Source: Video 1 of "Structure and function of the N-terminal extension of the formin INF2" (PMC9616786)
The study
The authors examine the short N-terminal extension of INF2, a formin (actin-polymerizing protein), its relation to calmodulin, and its role in the actin cytoskeleton, using MDCK II canine kidney epithelial cells with or without INF2.

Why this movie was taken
To compare live responses to the calcium ionophore A23187 (8 µM, added at time 0), used to raise intracellular calcium. Four columns, left to right: control (CTRL); INF2 KO; INF2 KO + INF2 (intact); INF2 KO + INF2 W11L14L18A (three N-terminal residues changed to alanine). The re-expressed proteins are mCherry fusions; mCherry is not shown. Each column has two greyscale channels: top, apparently the calcium sensor GCaMP6S (brighter when calcium rises); bottom, apparently SiR-Actin, a far-red live F-actin label that stains these cells weakly. The rows are not labelled by channel; this is inferred from the caption. Spinning-disk microscopy, 60x objective. The printed clock runs from -2.0 to 2.0 min over 9 frames (about 0.5 min apart if evenly spaced). No scale bar is visible.

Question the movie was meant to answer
How do the calcium signal and F-actin behave before and after ionophore in each of the four conditions, and where in the cell?

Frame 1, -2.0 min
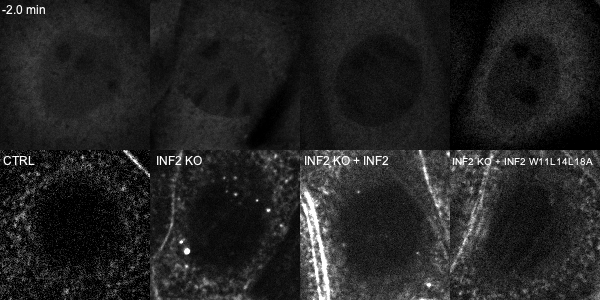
These MDCK cells are at rest, two minutes before ionophore, with calcium low and INF2 presumably held inactive. INF2 is a formin that nucleates and elongates actin filaments. In other cells, a calcium rise activates it through calmodulin, and actin briefly polymerizes on the ER and around the nucleus, often while cortical F-actin declines. A23187 will carry calcium across membranes, bypassing receptors, to test whether this response needs INF2 and its N-terminal extension. W11, L14 and L18 are probably hydrophobic contacts for calmodulin, so the triple alanine mutant asks whether losing them uncouples INF2 from calcium.

GCaMP6S is dim in all four conditions, as expected of a sensor with little calcium bound. It fills the cytoplasm, with a weaker signal in the nucleus and darker gaps there that are probably nucleoli. Small differences in baseline between cells may simply reflect sensor expression. SiR-Actin marks F-actin along stretches of cell border, most strongly in the cell rescued with intact INF2, and as fine grains in the cytoplasm. The knockout also has bright puncta near the nucleus, of uncertain nature. No cell has a distinct F-actin ring around its nucleus, so the nuclear rim is the place to watch after ionophore.

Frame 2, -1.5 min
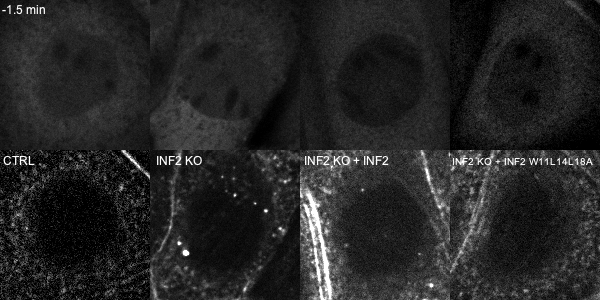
The cells are still at rest, but the knockout shows a calcium rise before any ionophore, strongest on one side of its nucleus. GCaMP6S there gains about half over the previous frame, while the opposite side and the nucleus gain only a fifth to a third. A whole-cell focus or illumination shift would not easily produce the one-sided part, so that part is probably spontaneous calcium release or entry, limited by buffering and pumps. The cell rescued with intact INF2 also brightens by about a fifth, in nucleus and cytoplasm alike, so the weaker, cell-wide part could be a basal calcium rise or a focus change. A single frame cannot rule out a local change in cell thickness.

F-actin does not reorganize with it. SiR-Actin keeps the same border cables in every condition, and no nuclear ring forms. The knockout's perinuclear puncta persist with only slight shifts, so they are stable structures and not brief bursts of polymerization. Lacking INF2, this cell cannot show whether so modest a calcium rise would activate the formin.

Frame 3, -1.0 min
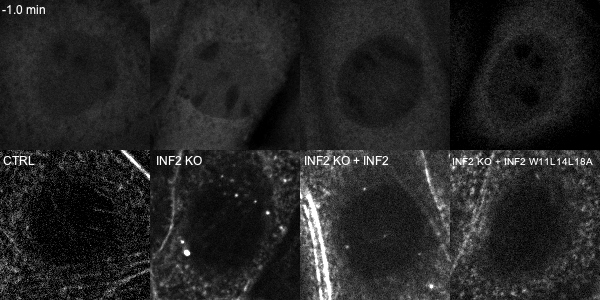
The knockout cell loses much of the one-sidedness of its calcium rise, but does not return fully to rest. GCaMP6S on that side of the nucleus falls by about an eighth, while the opposite cytoplasm and the nucleus climb a little further, so the difference evens out with the whole cell still brighter than at the start. Calcium spreading through the cytoplasm, together with pumping, would do this; a slow focus change could supply the cell-wide part. Its actin border and perinuclear puncta again show no clear response.

The control cell now shows fine F-actin fibres beside and across the nuclear area, where only grains were visible before. Its GCaMP6S did not rise, so calcium-activated INF2 is an unlikely cause; the focus has probably moved toward stress fibres above or below the nucleus. A focus change could also explain the mutant cell's fainter border actin and dimmer peripheral GCaMP6S. The cell rescued with intact INF2 keeps its strong border cables. No perinuclear F-actin ring has formed in any condition.

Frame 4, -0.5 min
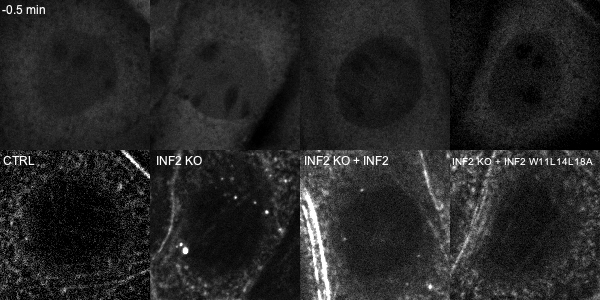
All four cells remain at rest in this last frame before ionophore: GCaMP6S stays dim, and SiR-Actin shows no F-actin ring at any nuclear rim. In the knockout, the cytoplasm beside the nucleus looks slightly brighter again, but the nuclear edge is also crisper, so a small calcium fluctuation cannot be told from a focus change. Its two largest perinuclear puncta have moved closer, to about 60% of their earlier separation, while each stays bright and compact. They are therefore probably separate mobile bodies, such as vesicles, travelling without INF2.

The control cell's fine fibres over the nucleus have nearly gone without any clear calcium change, and the mutant cell's border actin is sharper again, along with the thin GCaMP6S line at its far edge. Reversal in both channels supports the earlier reading that focus drifted, rather than actin assembling and disassembling.

The cell rescued with intact INF2 keeps its thick border cables and faint perinuclear actin. Re-expressed INF2 is therefore not visibly driving perinuclear assembly at resting calcium, consistent with an inactive formin. The mutant cell also lacks a ring, so the mutation does not obviously switch INF2 on.

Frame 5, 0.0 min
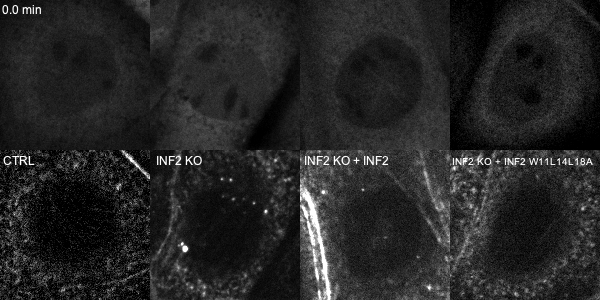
The ionophore has only just been added, and no cell yet shows a calcium flood: GCaMP6S stays dim in all four, and the nuclei remain darker than the cytoplasm. A23187 still has to mix through the medium and insert into membranes before it can carry enough calcium to load the sensor. The cytoplasm around the nucleus looks marginally brighter in the mutant cell and in the cell rescued with intact INF2, by no more than the earlier fluctuations. In the intact-INF2 and knockout cells such small gains have added up: both are about half again as bright as two minutes ago, in nucleus and cytoplasm alike. This could be a slowly rising basal calcium or a settling focus, and it has brought no actin ring.

A straight F-actin bundle has become clearer beside the nucleus of the intact-INF2 cell, running toward the cell border. It was already faintly present, and it is not a ring following the nuclear envelope, so it is probably an existing fibre coming into focus. Focus could also explain the mutant cell's fainter border actin and the knockout's more separated border strands. This frame therefore works as a last baseline, with no perinuclear F-actin ring in any condition.

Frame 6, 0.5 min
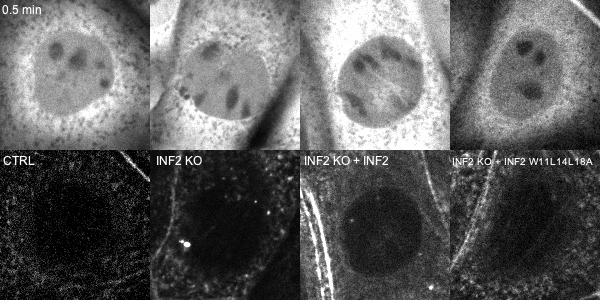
A23187 has now flooded all four cells with calcium. GCaMP6S brightens roughly four- to fivefold throughout the cytoplasm, and by a similar factor in the nucleus, which stays the dimmer compartment. Calcium therefore reaches the nucleus too, probably through nuclear pores, and the darker nucleus mostly reflects a smaller pool of sensor. Nucleoli and small cytoplasmic organelles stand out dark because they exclude the sensor. The knockout responds too, so calcium entry does not require INF2. The mutant cell looks dimmest but began dim, and its relative rise matches the knockout's. Some intact-INF2 cytoplasm is clipped at white, so its full rise cannot be measured.

Actin already changes in the cell rescued with intact INF2. SiR-Actin rises by about 40% at its nuclear edge and a quarter in the nearby cytoplasm, leaving the nucleus a sharp dark disc within an even haze. The nuclear interior hardly brightens, so this is not a general gain in signal; it is probably early filament assembly around the nucleus, though a focus shift could contribute. No distinct rim has formed yet. The border cables keep their width, while the straight bundle is largely lost. Cytoplasmic grains fade in the control and less in the knockout, so that loss need not involve INF2; the mutant keeps its grains.

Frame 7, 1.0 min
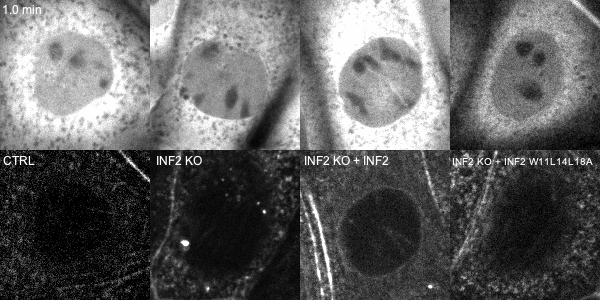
The cell rescued with intact INF2 now gathers F-actin into a thin rim at its nucleus. SiR-Actin at the nuclear edge rises a little further while the haze just outside holds steady and the cytoplasm farther out dims, so the edge now stands about 13% above its surroundings. A rim that follows the envelope favours the assembly reading of the earlier haze, probably by calcium-activated INF2 on the ER and outer nuclear membrane, although focus may still contribute. Its border cables have narrowed by about a third, partly as grainy actin beside them fades, which fits cortical actin declining as perinuclear actin grows. The nucleus also covers slightly less area than before ionophore, either squeezed or cut nearer its cap.

A short SiR-Actin line crosses this nucleus where GCaMP6S shows a matching streak, probably a fold of nuclear envelope holding cytoplasm. Filaments inside the nucleus are the alternative: in fibroblasts, A23187 makes INF2-dependent filaments grow inward from the inner nuclear membrane (PMC6872576).

Calcium stays high in every condition. It climbs by about a fifth in the control, most strongly around the nucleus, and slightly in the intact-INF2 nucleus. The knockout forms no rim despite its high calcium, as expected without the formin. The mutant also lacks one, though its nuclear edge is blurred in SiR-Actin. The control shows no clear rim either, perhaps because its actin staining is so weak.

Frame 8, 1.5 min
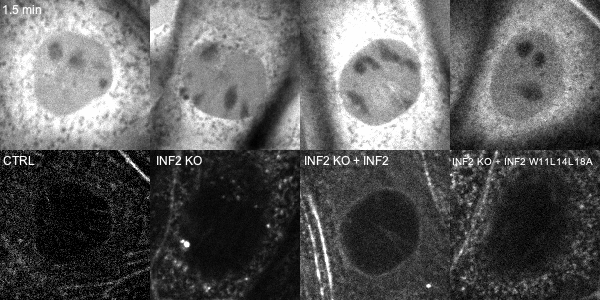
The control cell is now joining in. SiR-Actin at its nuclear edge jumps by nearly half and stands about 17% above the cytoplasm just outside, so its nucleus appears as a sharper dark disc with a partial, grainy rim, as expected if endogenous INF2 is responding. In other cell types perinuclear actin peaks within a minute of calcium entry (PMC5140269), so this cell is slow, or its weak staining hid the onset. Fine fibres over the nucleus are also clearer again, so focus could contribute. Its border cable shows no loss beyond its resting range.

The intact-INF2 cell keeps its perinuclear F-actin: the rim still follows much of the nuclear edge, slightly clearer along parts of it. A rim that persists over two frames is harder to dismiss as focus flicker. Its border cables stay thin but remain, so any loss of cortical actin is partial, and its nuclear cross-section keeps shrinking.

Calcium stays high around every nucleus. It hardly changes in the control, but falls by about a fifth in the outer cytoplasm of the knockout and intact-INF2 cells, perhaps as pumps begin to catch up or the focus shifts. The mutant is steady. The knockout and mutant keep their cytoplasmic actin grains and form no continuous nuclear rim. The mutant's calcium has risen about as much, relative to rest, as the knockout's, so its missing rim suggests impaired INF2 activation, although its absolute GCaMP6S signal is the weakest.

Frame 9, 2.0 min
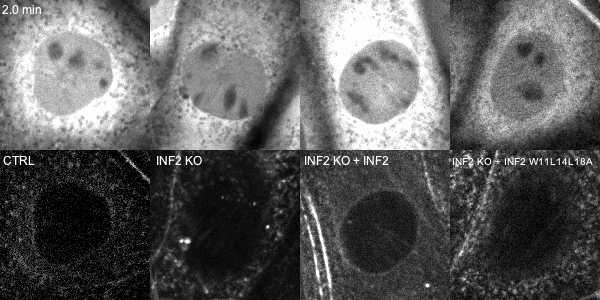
The control cell's actin response now clearly resembles that of the cell rescued with intact INF2. SiR-Actin forms a grainy rim along much of its sharply dark nucleus, strongest right at the edge, about a third above the cytoplasm just outside, and the border cable falls below its resting brightness. This would fit endogenous INF2 assembling filaments around the nucleus while cortical F-actin declines. However, the fibres over the nucleus have faded, so the focal plane may have shifted and could account for part of both changes. The nucleoli show the same pattern as before, which argues against a large shift, and the rim has now lasted and grown over two frames.

The intact-INF2 cell keeps its thin nuclear rim and surrounding haze without clear further growth, and its thinned border cables persist. Its nuclear cross-section is now nearly a fifth smaller than when ionophore was added; the actin rim or cell contraction may be compressing the nucleus, or the plane may cut nearer its cap. Its perinuclear calcium remains high, so INF2 activation could still be sustained. Calcium also stays raised in the other cells, though the control's outer cytoplasm dims.

Neither the knockout nor the mutant has formed a rim. Together the four cells suggest that calcium-triggered perinuclear assembly needs INF2 and its N-terminal residues, but the mutant's weaker GCaMP6S signal and one cell per condition keep this tentative.

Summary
INF2 links calcium to actin assembly: in other cells, calcium acting through calmodulin activates this formin on the ER and outer nuclear membrane. From -2.0 to 0.0 min, all four cells rested with low GCaMP6S and no perinuclear F-actin rim. The knockout showed a small one-sided calcium rise at -1.5 min, probably spontaneous, and both it and the intact-INF2 cell drifted up by about half before ionophore. By 0.5 min, A23187 had flooded every cell, with or without INF2. Calcium stayed high to 2.0 min, easing in outer cytoplasm.

Actin then diverged. In the intact-INF2 cell, F-actin rose by about 40% at the nuclear edge by 0.5 min as an even haze, became a thin rim at 1.0 min and persisted to 2.0 min. Its border cables thinned at 1.0 min but remained, and its nuclear cross-section shrank by nearly a fifth. The control formed a grainy rim at 1.5–2.0 min, with its border cable weaker at 2.0 min. The knockout and mutant kept their grainy actin and formed no rim. Focus drift may contribute to some of these changes.

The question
The movie answers it partly. Calcium rises in all four conditions (compare 0.0 with 0.5–1.0 min), so entry does not need INF2. Perinuclear cytoplasm is brightest, but the nucleus rises by a similar factor, roughly four- to fivefold. F-actin gathers at the nucleus only with intact INF2 (1.0–2.0 min) and in the control, later but with at least equal contrast to its surroundings (1.5–2.0 min), while both cells' border actin declines partially. The knockout and mutant show neither a rim nor clear border loss beyond their earlier fluctuations. This supports a need for INF2 and its N-terminal residues, which matter for binding calmodulin and the related calcium sensor centrin (PMC11589041). The mutant's relative calcium rise matches the knockout's but is smaller than the control's. The companion movie agrees: after A23187, GFP-MRTF-A enters the nucleus from 0.5 min with intact INF2, but not in the knockout or with the mutant, as expected if only intact INF2 consumes enough free actin. The unseen mCherry level, focus drift and one cell per condition prevent a firm conclusion.

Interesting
1. The intact-INF2 cell carries SiR-Actin along a line crossing its nucleus, matching a GCaMP6S streak at 1.0 min. A faint GCaMP6S streak was present before ionophore, so a nuclear-envelope fold may then gather actin. Alternatively, INF2-dependent filaments grow inside the nucleus, as A23187 causes in fibroblasts (PMC6872576). Confidence is moderate for the fold, low for assembly. Test: z-stacks with lamin, ER and nuclear-actin markers.

2. Cytoplasmic actin grains give way to smoother haze in the intact-INF2 cell, fade by about a quarter in the control, fade less in the knockout and persist in the mutant. Active INF2 might draw actin from these structures into a diffuse mesh. Confidence is low to moderate, given focus and weak staining. Test: fixed phalloidin z-stacks over time, with Arp2/3 inhibition.

3. The knockout's two largest perinuclear puncta are separate from the start and draw together, halving their separation by 0.0 min, before calcium rises. They then stay side by side. They could be actin-coated vesicles meeting, or dye in endosomes or lysosomes. Confidence is moderate for the approach, low for identity. Test: endosome and lysosome markers, phalloidin, and more knockout cells.

